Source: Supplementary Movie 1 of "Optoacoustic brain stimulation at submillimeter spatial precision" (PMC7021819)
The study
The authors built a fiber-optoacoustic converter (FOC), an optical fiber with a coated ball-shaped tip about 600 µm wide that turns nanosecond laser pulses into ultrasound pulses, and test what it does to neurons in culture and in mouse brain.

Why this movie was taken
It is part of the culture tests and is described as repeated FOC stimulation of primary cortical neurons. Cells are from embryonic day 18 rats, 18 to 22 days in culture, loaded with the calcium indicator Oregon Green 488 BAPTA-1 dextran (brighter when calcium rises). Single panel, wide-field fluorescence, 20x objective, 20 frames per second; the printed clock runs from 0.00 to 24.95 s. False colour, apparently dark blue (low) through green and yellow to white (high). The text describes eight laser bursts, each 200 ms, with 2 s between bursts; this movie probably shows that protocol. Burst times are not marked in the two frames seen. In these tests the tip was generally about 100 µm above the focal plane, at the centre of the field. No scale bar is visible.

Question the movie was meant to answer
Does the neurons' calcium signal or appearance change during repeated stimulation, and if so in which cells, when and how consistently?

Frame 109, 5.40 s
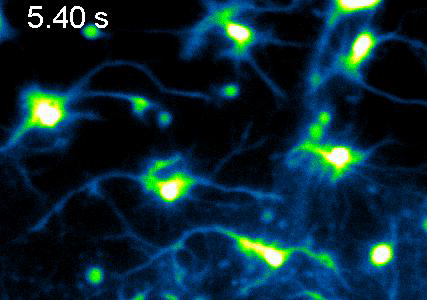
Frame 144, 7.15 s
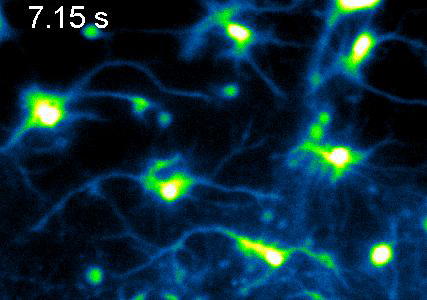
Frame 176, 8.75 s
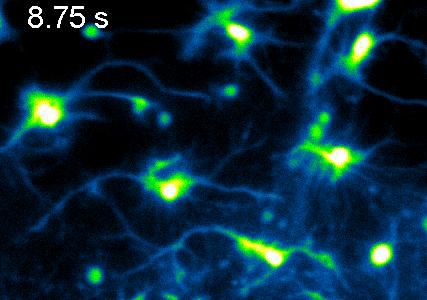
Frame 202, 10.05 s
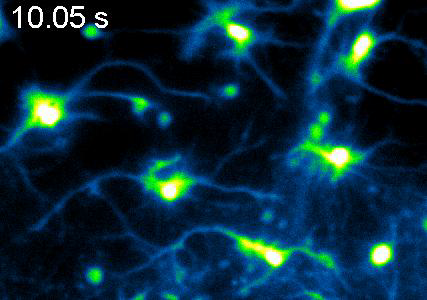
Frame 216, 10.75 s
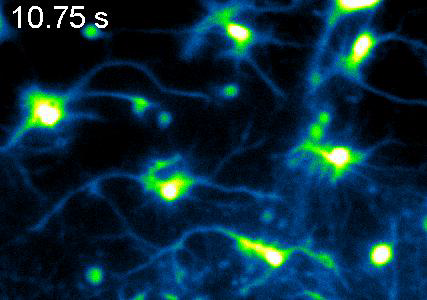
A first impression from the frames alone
The sign of the burst response seems to follow baseline brightness: bright objects rise, dark areas fall. Seen: at 5.40 s and 13.50 s all bright somata and thick processes gain brightness and several isolated round bodies brighten, while the diffuse background falls toward black. The notes add that a few faint round bodies hardly change. Neurons and process-free bodies therefore behave alike, sorted by brightness rather than by cell type. Inference: part of the fast signal could be a whole-image contrast change, such as less out-of-focus haze, a sharper focus from a pressure or heat lens, or display rescaling, with real calcium entry on top. Against a purely optical cause, the soma rise outlasts the dimming and leaves a slow tail. The notes treated the soma rise and the dimming as separate effects; a common optical part has not been excluded.

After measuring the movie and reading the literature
Cells brighten while the background briefly dims
During each laser burst bright cells mostly brighten while the faint background darkens for about 0.2 seconds, but some objects of equal brightness move in opposite directions, so this looks like two overlapping events rather than one change of image contrast.

What cannot be tested comes first: there is no calcium-free, fixed-cell or insensitive-dye control here, no raw data, no laser trigger record, and only one movie. Causes below are therefore inferred.

The first reader saw bright objects rise and dark areas fall at each burst and suspected a shared whole-image contrast change. The average trend is real at 8 of 8 bursts and far above quiet-period noise: pixels change sign at about 35-45 of 255 units. As a strict rule it fails. Among 22 local brightness peaks at middle brightness (45-160), 13 rise, 7 fall and 2 are mixed early in the burst. Above 90 units, though, 7 of 8 rise, so the bright end of the counter-evidence rests on one round body, which falls at 8 of 8 bursts beside a touching, slightly dimmer body that rises at 8 of 8. Dimmer matched pairs split too. Resting brightness explains 27% of the change in this range; an artificial contrast change added to quiet frames gives 84%. The first reader named this outcome as a refutation.

Timing also separates the two. The background drops for 4.0-4.4 frames at every burst, matching 200 ms, and is mostly back while bright structures are still near peak; these decay over about a second. In 4 of 6 soma rims the rise begins after the dip's first frame, but in 2 of 6 it is already there.

The best reading is a calcium rise, which the paper reports and plots (Fig. 2d) and supports with BAPTA and other-cell controls, plus a brief loss of light. So a shared optical part does exist, as the reader suspected, but mainly as dimming rather than a contrast change. A small sharpening is not excluded: 4 of 6 round bodies narrow by 0.4-4.8% during the burst, 2 widen.

The dip's cause is open. The tip surface warms by 1.6 °C, and the same group later called a laser-time fall in calcium traces a thermal artifact, with mCherry losing 1.9% per degree. One patch loses 12%, too much for that alone; the dip's centre could not be found.

A practical warning: the dimming begins 50-250 ms after the evenly spaced 'laser on' marks. Timing from the labels misled my own first pass.

Overall this is an apparent rule made by a reported calcium response and an artefact of a known kind. The supplementary figure images could not be opened.

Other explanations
1. One whole-image contrast change or per-frame rescaling explains both (about 0.04). For: binned average is close to a line; at F0 90-160, 7 of 8 peaks obey it. Against: matched objects differ in sign, R2 0.27 against 0.84 for an injected contrast change, different time courses.

2. Sharper focus or less haze adds a meaningful share of the soma rise, with calcium on top (about 0.12). For: 4 of 6 bodies narrow slightly during the burst; fine-structure gain rises about 10%. Against: that gain decays like calcium, 2 of 6 bodies widen, lateral shift is at most 0.06 px, and bright body (316,131) falls. As a contributor to the dip itself, about 0.4.

3. The dimming is a real calcium fall in background cells or glia (about 0.08). For: the lower right holds a diffuse cell mat. Against: it is fast, burst-long and also seen in sparse areas; the paper's astrocytes rise by 1.2%. No calcium-free test exists.

4. Tip glow, reflection or tip movement changes an additive background (about 0.3 as main cause). For: dip roughly constant in grey units. Against: no tip position is recoverable.

5. Compression or inversion artefact (about 0.03). For: block edges are visible around the small bodies. Against: raw RGB sums and luma-only inversion give the same signs.

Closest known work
Nearest: PMC11348214 (passages opened; same group, 2024, fiber emitter on cultured neurons): a transient fall in the Ca2+ trace during 50-100 ms CW heating is called a thermal artifact; mCherry falls more than 10% under the emitter, calibrated at -1.9% per °C. Same: laser-time dip opposing a calcium rise. Differs: CW heating, measured in neurons; no dip for 3 ms pulsed stimulation. What is left as new here: a dip in the background during 200 ms nanosecond-pulse trains in this movie, cause untested.

PMC10871046 (passages opened): ultrasound heating quenches fluorescence and mixes with calcium signals in mouse cortex; same kind of confound, other scale.

PMC9669258 and PMC8277806, passages opened: later fiber emitters with calcium imaging; no background dimming in the passages read.

PMC7021819: the source, soma transients.

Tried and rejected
Aligning to the printed 'laser on' gave a false missing dip in burst 2 and a background-soma correlation of -0.12; realigned, the dip is present at 8 of 8 and r is +0.72 between background change and soma rise (n = 8 bursts), meaning that a smaller rise goes with a deeper dip, driven largely by burst 7. The first colour map fitted badly and was replaced. Luma recheck lowers the body (323,118) from +14.2 to +11.7 and (164,118) from +2.3 to +1.6 without changing signs. Gaussian fits failed for the saturated body and two bodies near text. My earlier claim of no sharpening was label-aligned and is narrowed: aligned, 4 of 6 bodies narrow slightly. My earlier claim that the rise starts one frame after the dip holds for only 4 of 6 soma rims. Percentage dimming of dark background is not quoted as a physical value because the black level is unknown.

